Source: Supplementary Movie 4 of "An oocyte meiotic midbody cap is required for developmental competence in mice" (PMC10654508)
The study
The authors examine the midbody, the structure between two dividing cells, in mouse oocytes completing meiosis I, a very unequal division into a large egg and a small polar body. They use fixed and live imaging, drugs, compression and laser ablation to study its structure, formation and function.

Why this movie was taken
It is part of the work on microtubules during midbody formation. A live CF-1 mouse oocyte in Telophase I expresses EB3-GFP, which marks microtubule plus ends and is used to follow microtubule dynamics. No drug treatment is mentioned. Single panel, single confocal plane; such planes were chosen to show the dark zone of the midbody, with the spindle parallel to the plane. By the paper's convention the egg is left and the polar body right. The colours appear to be an intensity scale for the one channel (not explained). Methods give one image every 0.5 s; the printed clock runs 0.0 to 286.0, no unit shown, probably seconds. Scale bar length not stated.

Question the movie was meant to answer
How is EB3-GFP distributed, and how do its puncta move, on the two sides of the division?

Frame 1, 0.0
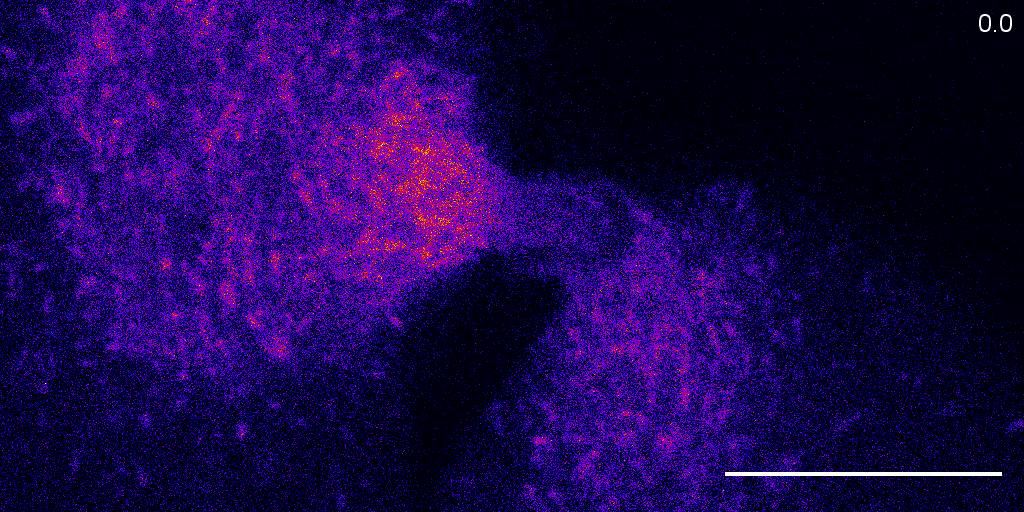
A mouse oocyte is finishing meiosis I, keeping nearly all its cytoplasm in the egg (left, by the paper's convention) and discarding one chromosome set into a small polar body. As the cytokinetic ring closes, it normally gathers the central spindle into a midbody, where overlapping antiparallel microtubules and their crosslinkers hold the bridge until abscission. EB3 binds the stabilising cap of growing microtubule ends and falls off behind them, so each moving EB3-GFP comet marks a plus end under assembly. The movie asks whether the two sides hold equal numbers of growing ends, and where those ends head.

Furrowing is already far advanced: a narrow neck joins the two cells above an unlabelled cleft, probably extracellular space. The sides are unequal. EB3 is densest in the egg's spindle remnant where it tapers into the neck, while the neck is dimmer and the polar body carries weaker, scattered puncta. The egg side probably has more growing ends, although a tilted bridge or more soluble EB3-GFP could contribute in a single plane. A faint darker band near the polar-body end of the neck may be the midbody's dark zone, where crowded proteins can exclude label, but noise leaves this uncertain. Comet direction cannot be read from one frame.

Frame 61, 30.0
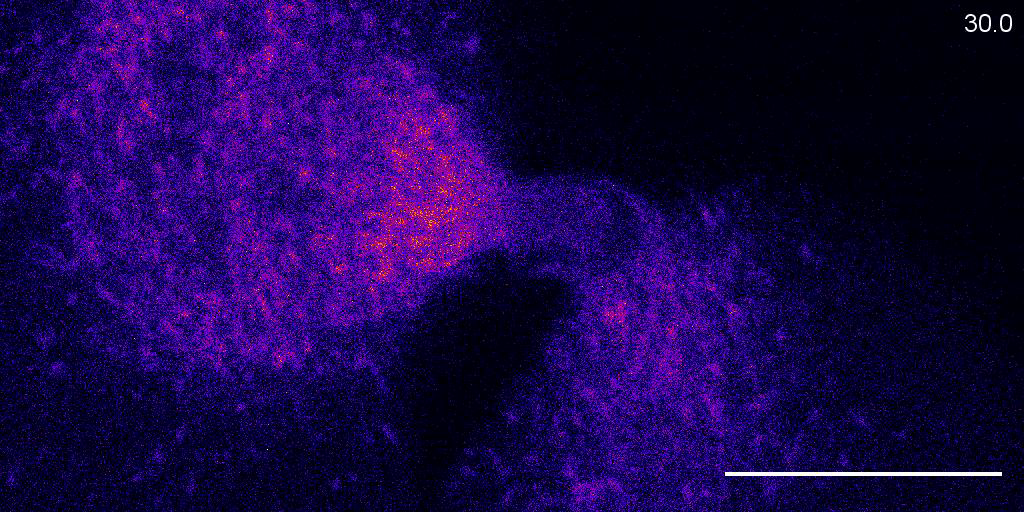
Plus ends on both sides of the division grow toward the bridge, while the bridge itself holds steady. In the egg's dense zone, where the spindle remnant tapers into the neck, EB3 comets stream toward the neck: 97% of the 62 that could be followed over a clear distance. In the polar body 97% of 60 run the opposite way, also toward the bridge. Both groups advance at about 1.1% of the scale bar per second, or 0.11 µm/s if that bar is 10 µm. The two arrays therefore point their plus ends at the midbody, as antiparallel halves of a central spindle should. The dense zone persists because arriving ends keep replacing those that stall or shed EB3. Beyond the egg remnant's lower margin, 95% of 38 comets run outward into the cytoplasm, so that edge also sends out growing ends.

The neck carries an even EB3 signal in which no moving comets can be followed; its ends are either too crowded or no longer growing. The dark band at its polar-body end, uncertain before, stays in place and is bordered on the polar-body side by a thin EB3-bearing rim. Noise would not persist like this, so a dark zone is now more likely. The neck does not measurably narrow; ingression is slow or stalled on this timescale.

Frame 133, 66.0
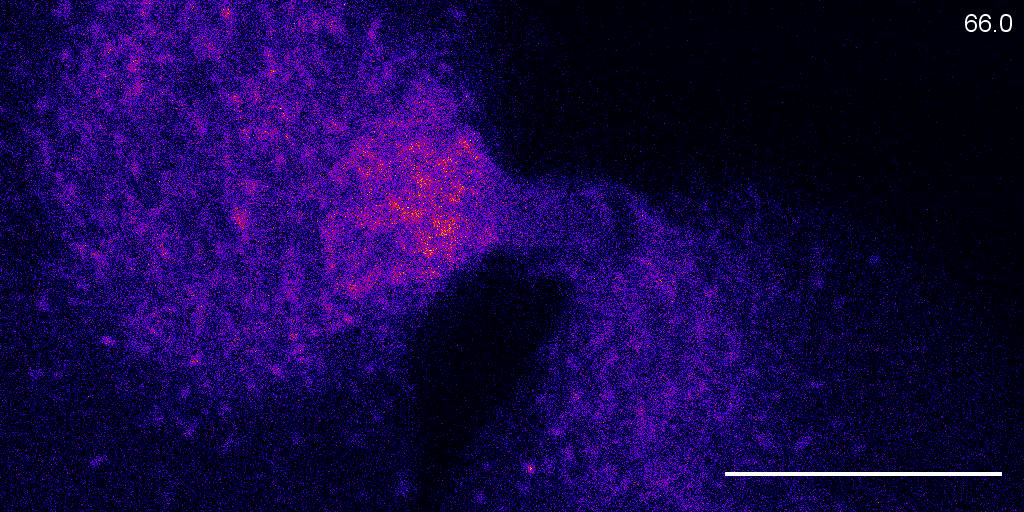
The midbody's dark zone becomes recognisable as a structure, with growing ends converging on it from both cells. The dark band at the polar-body end of the neck reads as a narrow arc bowed toward the polar body, about half as bright as the neck, with EB3 on both sides. The egg's neck ends in a rounded front and the polar body's signal forms a thin rim around it. This matches the ball-and-socket microtubule ends described for the mouse meiotic midbody, where a centralspindlin cap bulges toward the polar body and the core has a microtubule-free zone (PMC13689505). EB3 could be missing here because microtubules are absent, or because packed protein excludes it.

The two sides remain unequal. In the egg's dense zone 98% of 58 followed comets still run toward the neck, so the zone is renewed by steady traffic. In the polar body 90% of 42 run toward the bridge, but the brighter cluster near the cleft fades after about clock 42, and bright puncta become fewer. Fewer growing ends, focal drift or bleaching could each explain this, and the egg dims too. Outside the egg remnant's lower margin comets continue outward. The neck shows no clear narrowing.

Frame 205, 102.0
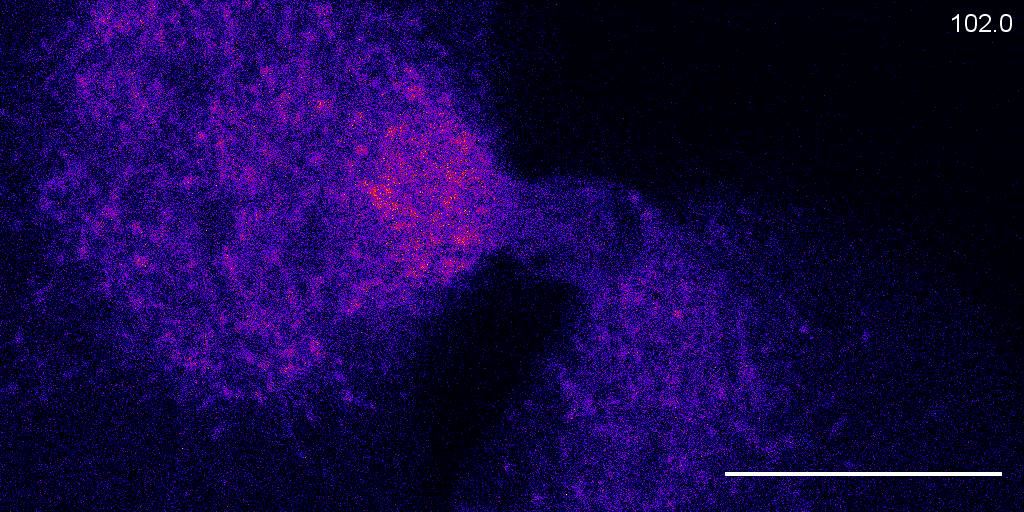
The egg's microtubule array keeps renewing its growing ends without changing its overall plan, and its two ends grow in different directions. In the dense zone against the neck, 93% of 55 followed comets run toward the neck. On the remnant's far side the dominant stream runs away from the bridge and along the array's flank, and between the two zones comets cross in both directions. Minus ends therefore probably lie within the remnant, as around a spindle pole. Short streaks fringe the lower margin by clock 102, and comets there do grow outward: 88% of 25 followed over this interval move away into the egg cytoplasm. In the polar body 85% of 34 still head for the bridge.

The egg zone, neck and polar body all look somewhat dimmer than at 66. A decline shared by both cells favours bleaching or focal drift over selective loss of polar-body microtubules, though it does not exclude some real loss. The egg-biased asymmetry survives it. The dark arc also persists while its polar-body border varies in brightness, as expected of a stable midbody matrix beside dynamic ends. The neck still does not clearly narrow.

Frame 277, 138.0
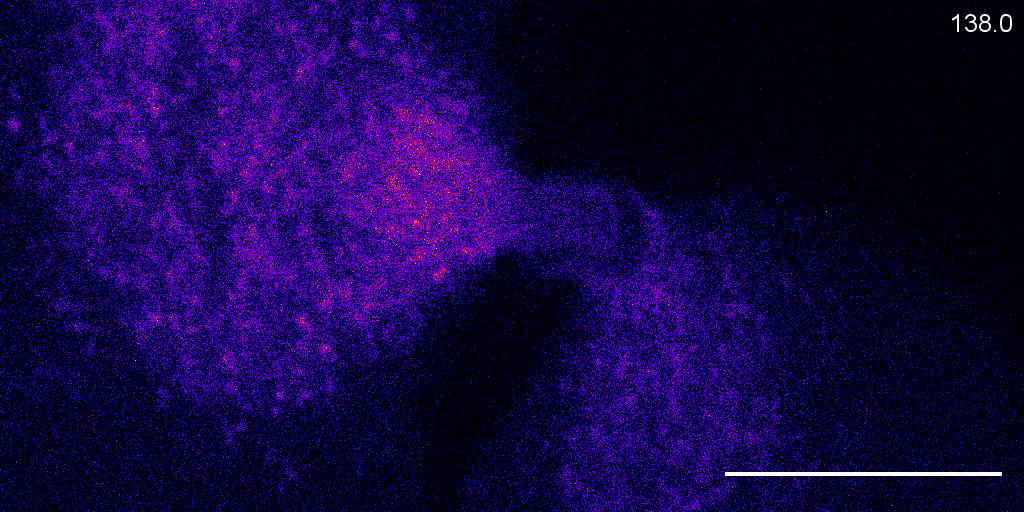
The bridge stays structurally stable while plus ends keep growing into it from both sides. In the egg's dense zone 98% of 51 followed comets move toward the neck, and in the polar body 89% of 38 move toward the bridge, so the convergent traffic is unchanged. At the far side of the egg's remnant, EB3 patches form and disperse without the array clearly expanding or shrinking. Outward growth from the lower margin continues throughout: 97% of 30 comets followed there move away from the array. The mostly compact puncta seen at 138 therefore do not mark an end to this flow; single comets simply vary in length and pass through the focal plane.

The egg's dense zone persists against the neck, somewhat dimmer by 138, and the polar body remains weaker, with only occasional bright puncta, such as one near clock 126. The dark arc keeps its place in the neck and its bow toward the polar body, and its EB3-bearing border there is distinct. This strengthens the case for a lasting midbody matrix, though not for how it excludes EB3. The neck shows no clear narrowing.

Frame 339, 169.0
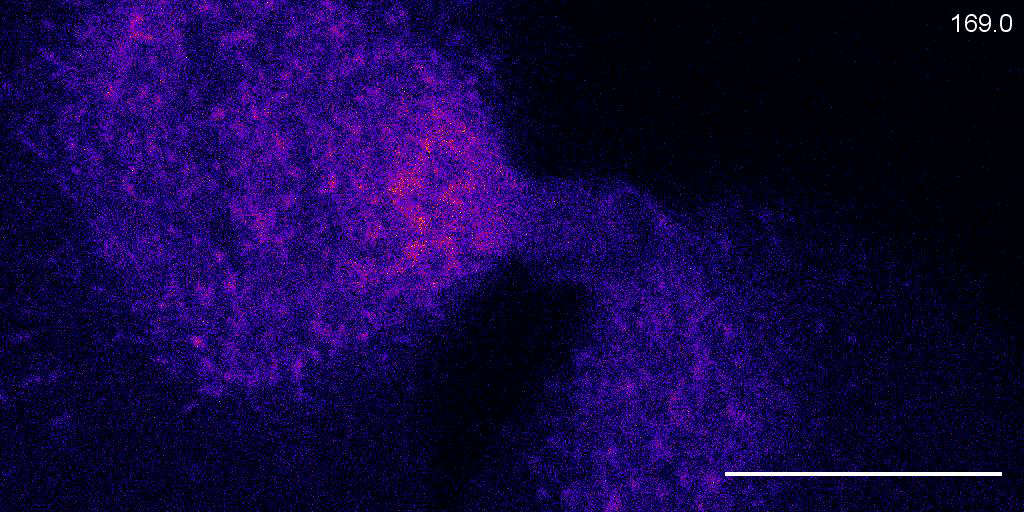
Plus ends keep growing toward the bridge in both cells, and the egg still holds the greater EB3 density. In its dense zone 85% of 40 followed comets move toward the neck, and in the polar body 88% of 32 move toward the bridge. The zone's bright spots therefore reshuffle because the ends carrying them travel through it.

At the egg remnant's lower margin, streaks such as the one trailing outward near 158 belong to an outward flow that continues at a lower detected number: 12 of 16 comets followed there move away from the array. Growth is still mainly outward there, with a minority moving inward or along the edge.

The polar body stops dimming for a while: its signal edges up from about 69% to 75% of the starting level by 153-159, then stays near 73%. A small focal shift is a likely cause, since the bridge also shifts within the field during this interval; a change in the number of growing ends is possible.

The dark arc keeps its place and depth through 169, at about half the neck's brightness, and only its EB3-bearing polar-body border dims a little. Fewer ends in that rim, or focus, would explain this without any change in the matrix. The neck does not clearly narrow.

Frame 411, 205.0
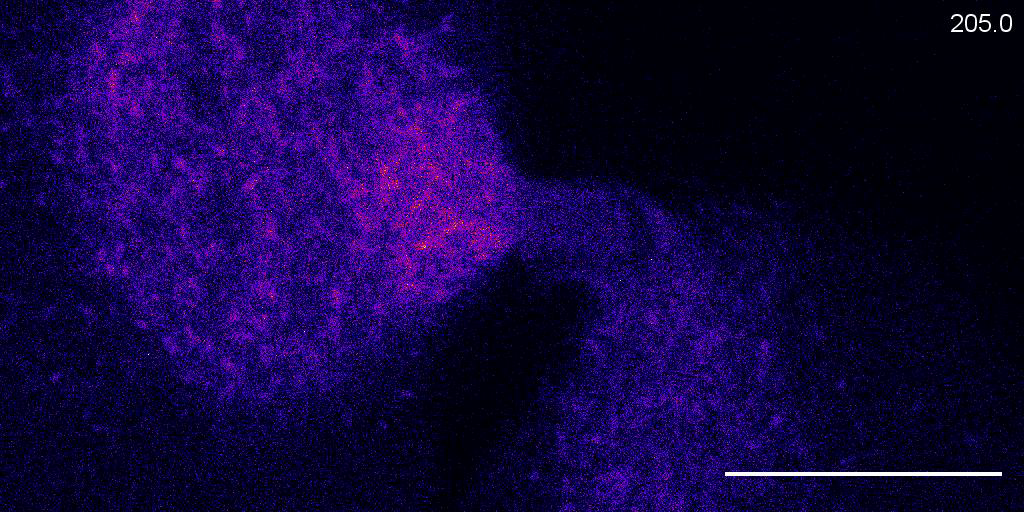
The midbody matrix stays in place as growing ends continue to converge on it. The dark arc at the polar-body end of the neck keeps its position in the neck, its bow toward the polar body and its usual depth through 205, with EB3 signal on both sides.

In the egg, puncta across the outer spindle remnant are replaced continually, leaving a patchy array with shifting gaps, while the dense zone against the neck stays the brightest region. There 91% of 35 followed comets move toward the neck. Outside the lower margin 95% of 22 move outward. Streaks projecting from the upper margin at 205 fit comets that run out from that flank or along it toward the neck, so growth into the cytoplasm is not confined to the lower edge.

The polar body dims from about 73% to 62% of its starting signal and fewer of its comets can be followed, but 90% of those 20 still run toward the bridge. Its growth therefore keeps its direction; fewer ends, bleaching or focal drift could each lower the signal. The neck still does not clearly narrow.

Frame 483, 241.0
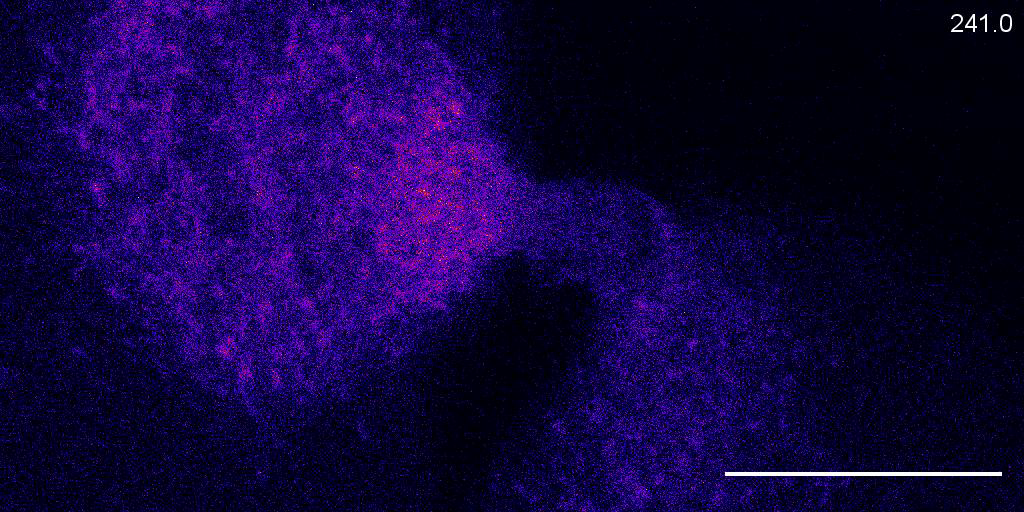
Growing ends leave the egg's spindle remnant at one edge while others keep running into the bridge. Between 211 and 224, EB3 streaks lie just outside the margin facing away from the neck, and their direction can be read: one followed from 216.5 to 224 moves outward by about 12% of the scale bar, and 93% of 14 comets followed there over the interval move away from the array. By 229-235 that edge is smoother and streaks run along it rather than outward; few comets are detected outside then, and by 241 small projections reappear. The outflow thus varies, with some ends probably following neighbouring microtubules around the edge, although ends entering and leaving the focal plane could produce the same alternation.

The dense zone beside the neck persists, with 93% of 40 comets heading for the neck. The polar body dims slowly, and 17 of the 20 comets that can be followed there still run toward the bridge. The dark arc stays in place, its polar-body border distinct at 241, and the neck does not clearly narrow: the midbody matrix remains stable amid this convergent traffic.

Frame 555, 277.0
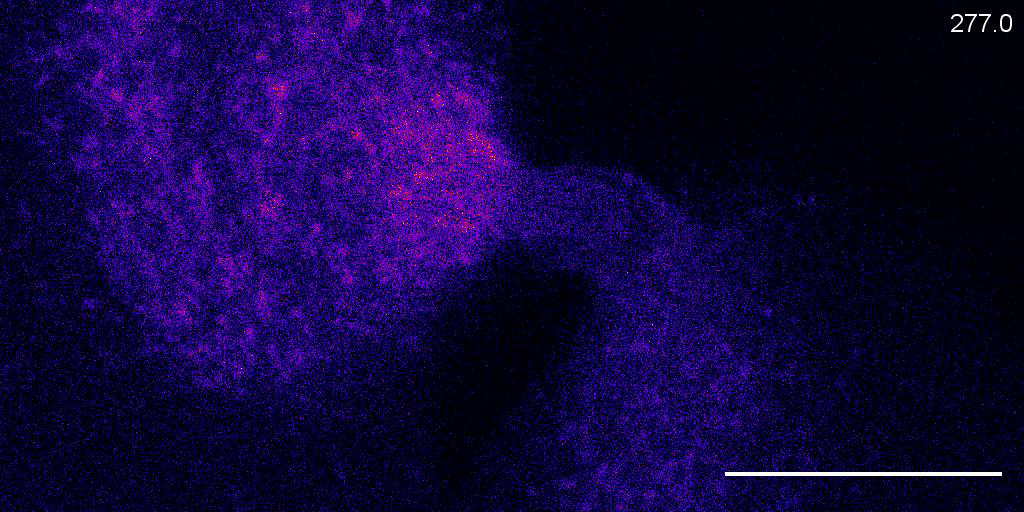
The egg's spindle remnant keeps turning over its plus ends without losing its orientation toward the bridge. In the dense zone beside the neck all 33 comets that could be followed move toward the neck, while puncta and gaps rearrange across the outer remnant. Near 265-271 more EB3 streaks lie outside the margin facing away from the neck than in the preceding half minute, and 12 of 16 comets followed there over the interval move outward, so this is a real rise in outward growth into the focal plane. Few remain by 277.

The polar body grows fainter and more even, to just over half its starting signal, while the egg's array as a whole has kept more of its own. Most of the 15 comets still traceable there run toward the bridge. Uniform bleaching alone does not explain a steeper loss on one side; fewer growing ends, a small polar-body EB3 pool that bleaches faster, or a local focal change remain possible.

The dark arc remains in place throughout but is slightly shallower by 277, while its polar-body rim stays faint. Loss of the matrix need not follow. The neck and egg remnant shift together by about 4% of the scale bar, probably drift, and the neck does not clearly narrow.

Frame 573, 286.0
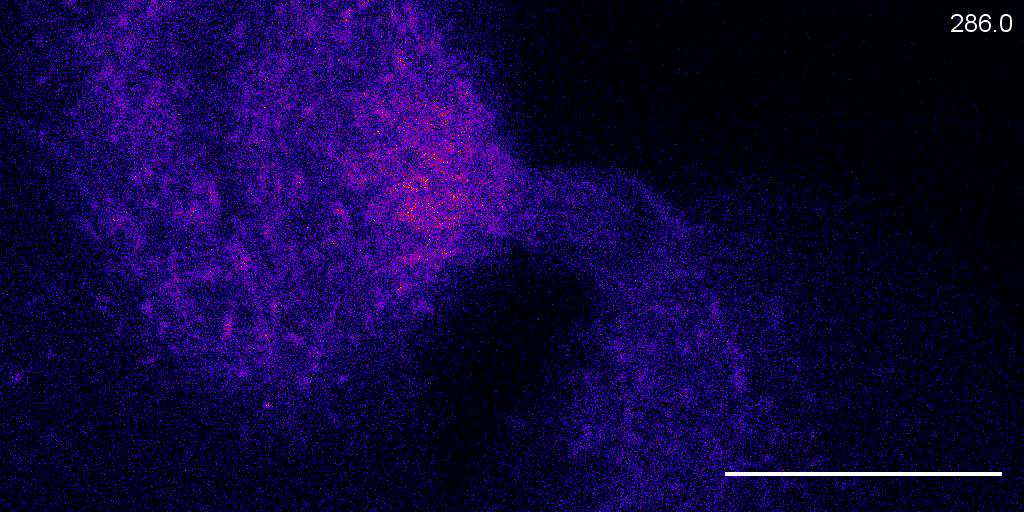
Growing microtubule ends still converge on the midbody from both cells as the movie closes, so the system ends in much the same steady state. In these last 9 s all six comets that could be followed in the egg's dense zone move toward the neck, and the polar body's EB3 pattern as a whole shifts toward the bridge. Within the egg's outer remnant, one compact EB3 cluster lasts from 277 until about 280 before dispersing, probably because several ends grew close together and then diverged, stalled or left the focal plane. Isolated puncta lie outside the remnant's lower margin at 286, where the pattern again moves outward on average.

The dense zone beside the neck persists as the egg's brightest region. The polar body stays faint, at just over half its starting signal, without a measurable recovery. Its ends are nevertheless still growing, since its puncta keep moving.

The dark arc stays in place to the end, still a little shallow, between the even signal of the neck and the thin rim of the polar body. With no clear narrowing of the neck, the evidence favours a stable midbody matrix between two unequal arrays whose plus ends point at it.

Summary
Late in meiosis I, the oocyte and its polar body stay joined by a bridge in which overlapping microtubules assemble a midbody. EB3-GFP binds growing plus ends, so its moving comets report where microtubules assemble and which way they point. From 0.0 to 286.0 the system stayed near a steady state. In the egg's dense zone beside the neck, 95% of 380 followed comets ran toward the neck; in the polar body, 89% of 262 ran toward the bridge. Plus ends of both arrays therefore face the midbody. Beyond the egg remnant's lower margin, 90% of 208 comets grew outward into the cytoplasm, in fluctuating numbers but throughout the movie, and the far side of the remnant grew mainly away from the bridge. The neck held an even EB3 signal without traceable comets. A dark arc at its polar-body end, bowed toward the polar body, stayed in place throughout and became slightly shallower at the end. Signal declined everywhere, probably largely by bleaching, to about 59% in the dense zone and 54% in the polar body. The neck kept its width, and abscission was not seen.

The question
The movie answers both parts for this oocyte and plane. Distribution: EB3-GFP is densest in the egg beside the neck, roughly twice the polar-body level, lower through the neck and lowest in the dark arc. The bias persists as both sides dim, although intensity in one plane is not a count of growing ends. Movement: comets converge on the midbody from both sides at similar median speeds, about 1.1% of the scale bar per second (0.11 µm/s if the bar is 10 µm, its length in the paper's Movies 1 and 2). The egg also sends ends away from the bridge. What happens to ends once they enter the neck is not resolved.

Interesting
The egg's neck ends in a rounded front and the polar body's EB3 forms a rim around it, with the dark arc between. This matches the ball-and-socket ends and centralspindlin cap described for the mouse meiotic midbody (PMC13689505), and MKLP1 forms a similar crescent bowed toward the polar body in the paper's Movie 2. Position and shape: confident; identity of the arc here: probable, since no matrix protein is labelled. Imaging EB3 with labelled MKLP1 would test it.

Comets stream to the mouth of the neck but cannot be followed within it, although the similarly bright polar body gives clear comets. Ends may stop growing there, or be packed too tightly to separate. Absence of traceable comets: confident; cause: unknown. Super-resolution comet imaging, or local photobleaching of the neck to see whether EB3 returns quickly, could separate these.

The egg's remnant has a divide: ends near the bridge grow toward it, ends on the far side and lower margin grow away. Minus ends probably lie within the remnant, as around a pole. Directions: confident; the pole: a guess. Labelled γ-tubulin or pericentrin would show it. The polar body dims more than the egg's array as a whole; a small EB3 pool bleaching faster behind a closed midbody could explain this, as could fewer ends or focal drift. Bleaching one cell while watching the other would test exchange.

